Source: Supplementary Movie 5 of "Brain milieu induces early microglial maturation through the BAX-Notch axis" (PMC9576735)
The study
The authors use zebrafish carrying a mutation in bax (bax cq55), a gene known for its role in cell death, together with mouse embryos, to ask how the embryonic brain environment influences the development of microglia. Part of the work images spontaneous calcium signals in neurons.

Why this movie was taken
It tests a manipulation of neuronal calcium in living, anaesthetised 3 dpf bax cq55 mutant larvae. Caged IP3 or caged glutamate was injected into the midbrain and released with a 405 nm laser, and calcium was imaged afterwards. Neurons express GCaMP6s under the HuC promoter (green, brighter when calcium rises). Three panels, left to right: control, IP3 uncaging, glutamate uncaging; the exact control treatment is not stated. Each shows one unilateral optic tectum region, in a single confocal plane about 30 µm deep, 1 frame per 5 s, clock 00:00:00 to 00:16:35 (h:min:s). Scale bar 20 µm.

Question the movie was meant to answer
Do neuronal calcium signals differ between control, IP3 uncaging and glutamate uncaging, and if so, where, when and how often?

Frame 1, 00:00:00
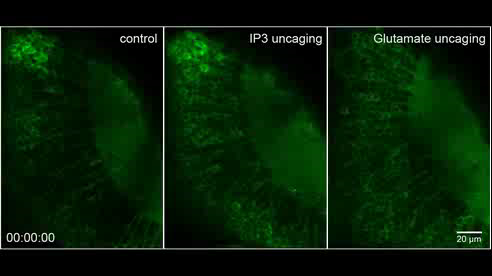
The optic tectum of each 3 dpf larva is a young visual centre with two main compartments. Neuronal cell bodies pack the periventricular layer, seen as small rings because GCaMP6s is largely kept out of the nucleus. Their processes run outward, visible as fine stripes, into the neuropil, the smooth zone near the lateral edge where dendrites and axons mingle and, from other work, retinal axons make synapses.

At rest these neurons pump calcium out of the cytosol; spikes and synaptic input let it in, and GCaMP6s reports the rise over seconds. At 5 s per frame, single spikes will be missed, but bursts and slow waves should register. The two uncaged molecules act differently: IP3 opens receptors on the ER and releases stored calcium, while glutamate activates receptors at the cell surface and can recruit connected neurons. Because bax promotes apoptosis, the mutants should lose fewer neurons, probably reducing the death-related cues known to draw microglia into the brain.

Uncaging precedes imaging, yet no panel shows an obvious tissue-wide calcium surge. The brighter somata clustered at one end of the layer in the control and IP3 tecta could reflect higher resting calcium or stronger reporter expression. The neuropil glows diffusely in all three. One frame cannot separate activity from baseline, so each tectum must be judged against itself over time.

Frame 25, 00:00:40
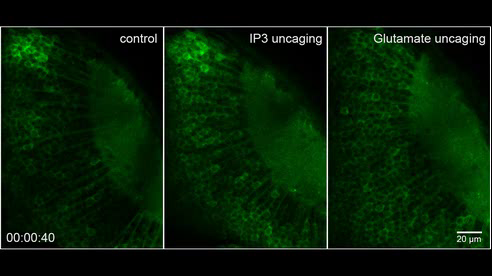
Neurons in two of the three larvae are already active, and in the IP3 tectum several act together. The soma at the neuropil border and a small group about 30 µm away, nearer the cell-body layer, are at baseline at 00:00:30 and both rise by roughly 60–100% within the next 5–10 s, while the cells between them stay dim. A joint onset in separated cells points to a shared trigger, such as synaptic input, more than to independent ER release, although this is only one event.

The control tectum has activity too. A soma between the layer and the neuropil starts bright, about double its baseline, and is dark again by 00:00:35, so spontaneous firing does not need uncaged IP3 or glutamate.

Most tectal neurons stay near their starting level, and no wave crosses the layer or neuropil. The rings and processes become clearer as the video encoding sharpens, so that gain should not be read as a calcium rise.

The bright cluster in the control and IP3 tecta holds steady, which favours stronger reporter expression or sustained high calcium. A lone bright soma in the glutamate tectum also persists, without a discrete transient.

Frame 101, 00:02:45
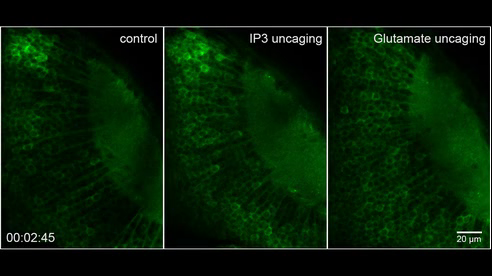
Two sets of neurons in the IP3 tectum are taking turns raising calcium. The border soma and the small group near the neuropil stay high until about 00:01:30 with one brief dip, then fade together. As they fade, a deeper soma and two others closer to the neuropil brighten. At 00:02:10–00:02:20 the border set flashes again and the opposing set dips, then recovers and is still bright at 00:02:45. Cells within a set share their timing, so common drive is likelier than each cell cycling alone; inhibition between sets would explain the exchange, though this is a guess. Another soma rises at 00:01:40 and stays high past 00:02:45.

These rises last from about 10 s to over a minute. The longer ones far outlast the decay of GCaMP6s after a spike, suggesting repeated firing or slow ER release.

In the glutamate tectum, a mid-layer soma jumps by about 55% at 00:01:45 and decays over 50 s, the first clear transient there, with a weaker rise in a distant soma. The control soma that flashed at the start stays silent. The treated neuropils flicker by only a few percent.

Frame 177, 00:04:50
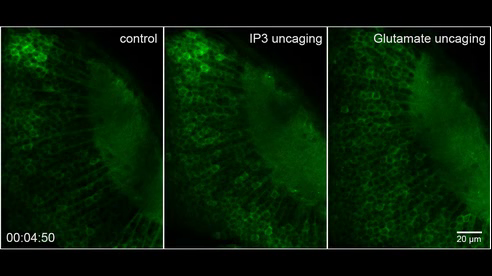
The two sets of neurons in the IP3 tectum keep exchanging activity. The group near the neuropil and its border soma rise together at 00:02:55 and fade by 00:03:40; the deeper soma and its two partners are high from about 00:03:35 to 00:04:15; then the border set jumps again at 00:04:30 and remains visible at 00:04:50. Cells between them stay steady, so a focus shift is unlikely.

Shared synaptic input could produce this pairing; in other studies tectal neurons fire spontaneously in small assemblies, even without the eyes (PMC6021757). IP3-driven ER release could make single cells oscillate, but would need coupling or a common trigger to align separated cells.

The control soma between the layer and neuropil flashes again, by about 150%, at 00:04:05 and is gone by 00:04:40, with a weaker joint rise in a soma about 30 µm away. Recurrent, paired activity therefore exists without either uncaged molecule.

In the glutamate tectum, a deep soma is high from 00:02:45 to about 00:04:20, and at 00:04:00 the mid-layer soma seen at 00:01:45 rises together with two distant somata. IP3 still has more active cells, in one larva per condition.

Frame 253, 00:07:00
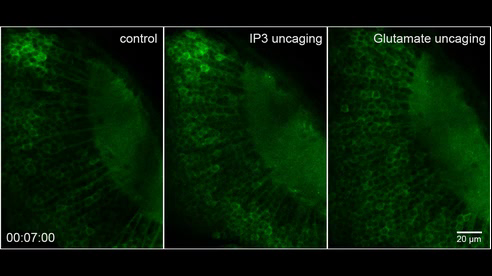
Neurons in the IP3 tectum continue to take turns. The border set has faded by 00:05:10, when the deeper soma nearly doubles in brightness and its partners closer to the neuropil rise with it. The group and its border partner interrupt briefly at 00:05:20, return strongly at 00:05:50, and stay active in several overlapping rises until about 00:06:50, leaving this area largely quiet at 00:07:00.

The main onsets of the border set, near 00:02:55, 00:04:30 and 00:05:50, are 80–95 s apart, but the brief flashes between them show that this is not a strict rhythm. Recurring joint timing favours shared synaptic drive; cycles of ER release and refilling in each cell would not by themselves align. The movie cannot tell whether uncaged IP3 set this going.

The control soma fires again at 00:06:30, as strongly as before but for only 10–15 s. In the glutamate tectum, a mid-layer soma with a short process is high from 00:05:15 to about 00:05:55, accompanied weakly by another some 30 µm away, and the soma active at 00:04:00 jumps again at 00:05:55. No neuropil changes by more than about 5%.

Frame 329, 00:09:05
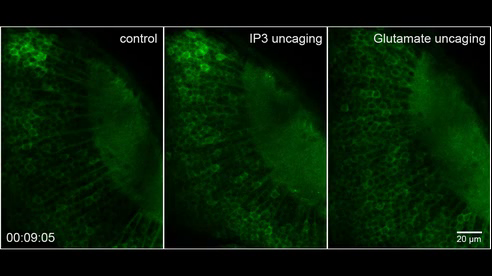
Two neurons in the glutamate tectum now raise calcium together, repeatedly. The mid-layer soma with its short process and a partner about 30 µm away both jump at 00:07:10, again at 00:07:40, and twice more between 00:08:10 and 00:08:30, matching within 5 s, and are near baseline by 00:08:45. Shared input to a small assembly fits this better than lingering glutamate, which glial transporters normally clear quickly.

The two sets in the IP3 tectum keep alternating. The group near the neuropil and its border partner rise at 00:07:10–00:07:35, flash at 00:08:15–00:08:20, and rise again at 00:08:55, staying bright at 00:09:05. The deeper soma and its partners are high in between, from about 00:07:45 to 00:08:10, and again after the flash. Gaps between border-set rises of about 40–80 s make the rhythm loose, but the opposite phases hold, as inhibition between assemblies could explain. Most other cells do not change with either set, so a focal shift is unlikely.

The control soma fires again at 00:08:50, doubling its brightness, and is fading at 00:09:05; its weaker partner joins it. No neuropil surges.

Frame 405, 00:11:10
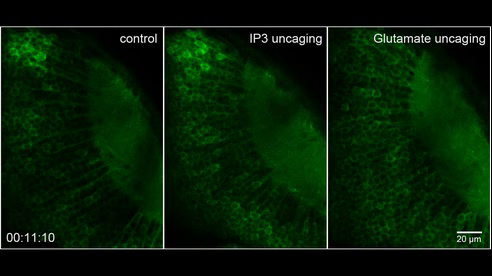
The paired neurons in the glutamate tectum fire together again, in their strongest rise so far. At 00:10:25 the mid-layer soma, with the start of its process toward the neuropil, doubles in brightness and its partner about 30 µm away rises by some 40%; both are near baseline by 00:10:50. The soma active at 00:05:55 had begun to rise just before, at 00:10:15–00:10:20, and decays more slowly. Neighbours stay sharp, so focus drift is unlikely. Such a brief joint rise fits a burst of spikes on shared input. A direct effect of glutamate released before imaging is doubtful this late; spontaneous firing or altered excitability is more likely. A soma between the layer and neuropil also flashes at 00:10:50.

In the IP3 tectum, the group near the neuropil and its border partner fade by about 00:09:50 but return together, more weakly and briefly, at 00:10:25 and 00:10:55. Their opposing set flashes at 00:09:30 and 00:10:10. The alternation therefore continues at lower amplitude, with shorter turns.

The control soma finishes its rise by about 00:09:15 and is then silent. No neuropil surges broadly.

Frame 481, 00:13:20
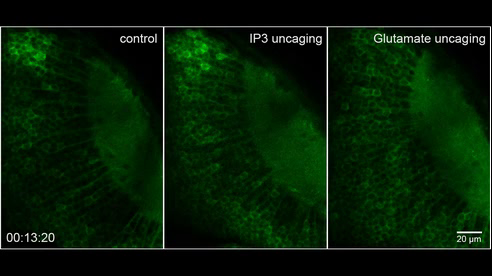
The neuron pair in the glutamate tectum enters another bout of joint activity. The mid-layer soma and its partner rise together at 00:11:55 and again near 00:12:10, 00:12:30 and 00:12:40, then subside by 00:13:00. Repeated matching within 5 s strengthens the case for common synaptic input to a small assembly; lingering uncaged glutamate probably would not select the same two cells. The soma between the layer and neuropil gives the largest rise in this tectum, nearly tripling at 00:12:05 and fading within about 20 s, while a deeper soma stays high from about 00:11:30 to 00:13:20.

In the IP3 tectum the alternation goes on in weaker, shorter turns. The group near the neuropil and its border partner flash at 00:11:40 and 00:12:05, the opposing set is active from 00:12:20 to about 00:13:10, and the border set returns as that set fades.

The same control soma fires again at 00:12:00 and 00:12:25–00:12:35, with its weaker partner, so its events recur every few minutes without IP3 or glutamate. The bright cluster in control changes only slowly, with no discrete transient. Recurrent activity occurs in all three tecta, but few control cells take part.

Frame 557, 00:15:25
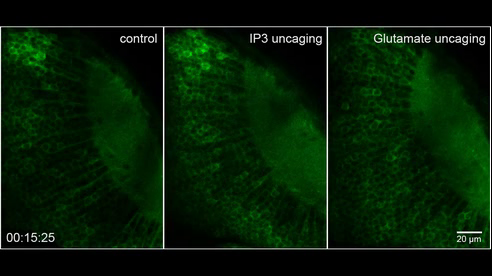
Neurons in the IP3 tectum still trade activity, now weakly. The small group near the neuropil and its border partner fade after about 00:13:35, flicker together around 00:13:50–00:14:05 and 00:14:25–00:14:35, and rise again at 00:15:15, remaining visible at 00:15:25. The deeper soma is raised between these turns, around 00:14:45–00:15:00, and its partners nearer the neuropil brighten at 00:15:05, just before the border set takes over. A different soma, at the edge of the deeper cell-body layer, is active from about 00:14:20 to 00:15:20. Slow one-way change in the imaged cells may weaken these signals over the movie, but cannot make separated sets swap back and forth.

In the glutamate tectum, the pair makes a faint joint rise at 00:13:55 and clearer ones at 00:14:40 and 00:15:05. Both cells start within the same 5 s, so neither visibly leads, which favours a shared source of drive.

The control soma between the layer and neuropil fires again from 00:14:30 to 00:14:55, doubling its brightness, with a weak rise in its partner. No neuropil surges broadly.

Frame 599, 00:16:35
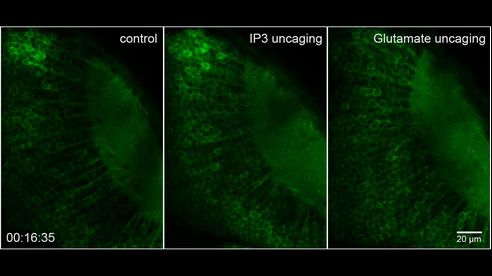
The same two neurons in the glutamate tectum raise calcium together once more. Both are near baseline at 00:15:55, rise by about 25–40% at 00:16:00, and decline by 00:16:35. Their main bouts, starting near 00:07:10, 00:10:25, 00:11:55, 00:14:40 and 00:16:00, are 80–195 s apart, which suggests intermittent network bursts rather than lingering glutamate.

In the IP3 tectum, the border cell and the group near the neuropil fade by 00:15:45 as the deeper soma brightens, joined by a soma nearer the neuropil at 00:15:55. The border set makes a weak return at 00:16:15, when the deeper soma dips, and that soma rises again at 00:16:25. The exchange thus continues to the end at low amplitude. A soma in the bordering part of the layer is also high from 00:15:55.

Control neurons show no clear transient in this last minute. Over the whole movie, many more cells are active in both treated tecta than in control, where one soma and a weaker partner account for nearly all the strong events. With one larva each and no pre-uncaging baseline, this cannot establish that uncaging caused the difference.

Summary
Tectal neurons keep their cell bodies in the periventricular layer and send processes into the neuropil, where they receive synapses. Spikes, synaptic input or ER release raise cytosolic calcium, pumps clear it, and GCaMP6s reports the balance. Most neurons stayed near baseline for all 16.5 min, with activity confined to scattered somata.

In the IP3 tectum, a group near the neuropil and its border partner rose together at 00:00:35, 00:02:10, 00:02:55, 00:04:30, 00:05:50, 00:07:10, 00:08:15 and 00:08:55, and a second set of somata was active in between. After about 00:10:00 the turns became weaker and shorter but continued to the end. In the glutamate tectum, separate somata fired from 00:01:45, and a mid-layer pair fired jointly in bouts starting near 00:07:10, 00:10:25, 00:11:55, 00:14:40 and 00:16:00. In control, one soma fired at the start and near 00:04:05, 00:06:30, 00:08:50, 00:12:00 and 00:14:30, usually with a weaker partner.

Signals lasting tens of seconds fit repeated firing or slow ER release. Joint rises favour shared input, probably synaptic.

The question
The movie answers partly. The main difference is how many neurons were active: counting transients of at least about 20% of local brightness gives roughly fifteen sites in the IP3 tectum, a dozen in the glutamate tectum and three in control. Active cells in control still fired repeatedly, so recurrence alone does not mark treatment. Activity lay in scattered somata of the cell-body layer and near the neuropil border; the neuropil only flickered by up to about 5% in the treated tecta and less in control, and no tissue-wide wave was visible. IP3 activity was present from 00:00:35 and strongest in the first ten minutes; glutamate activity was spread from 00:01:45 to the end. With one larva each, no pre-uncaging baseline and an unstated control treatment, the movie cannot show that uncaging caused the differences. An untreated bax mutant in the study's companion movie also has scattered active somata, so variation between larvae may contribute.

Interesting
First, two separated sets of neurons in the IP3 tectum traded activity throughout, with border-set rises 40–95 s apart before 00:09:05. Cells within a set rose within about 5 s of each other, and opposite sets fell as the other rose. Competing assemblies with inhibition between them could do this; independent ER cycles would not stay aligned. Confidence is high for the alternation and low for the mechanism. Most cells did not follow either set, and the slow image change ran one way, so a rhythmic focal shift is unlikely. Blocking GABA receptors, IP3 receptors or spikes would separate the mechanisms.

Second, the same two neurons in the glutamate tectum, about 30 µm apart, rose together in at least five bouts, with no visible lead. They may belong to one assembly. A weaker pair in control shows that such coupling does not require uncaging. Confidence is high for the pairing and low for its cause; faster volumetric imaging with glutamate receptor blockers or tetrodotoxin would test synaptic drive.

Third, a persistently brighter cluster of somata marks one end of the layer in control and IP3, but not as clearly in glutamate. Its cells changed only slowly over minutes. It could reflect stronger HuC-driven expression, higher resting calcium, or a different tectal region. Ratiometric calcium imaging with maturation markers in matched planes would distinguish these.

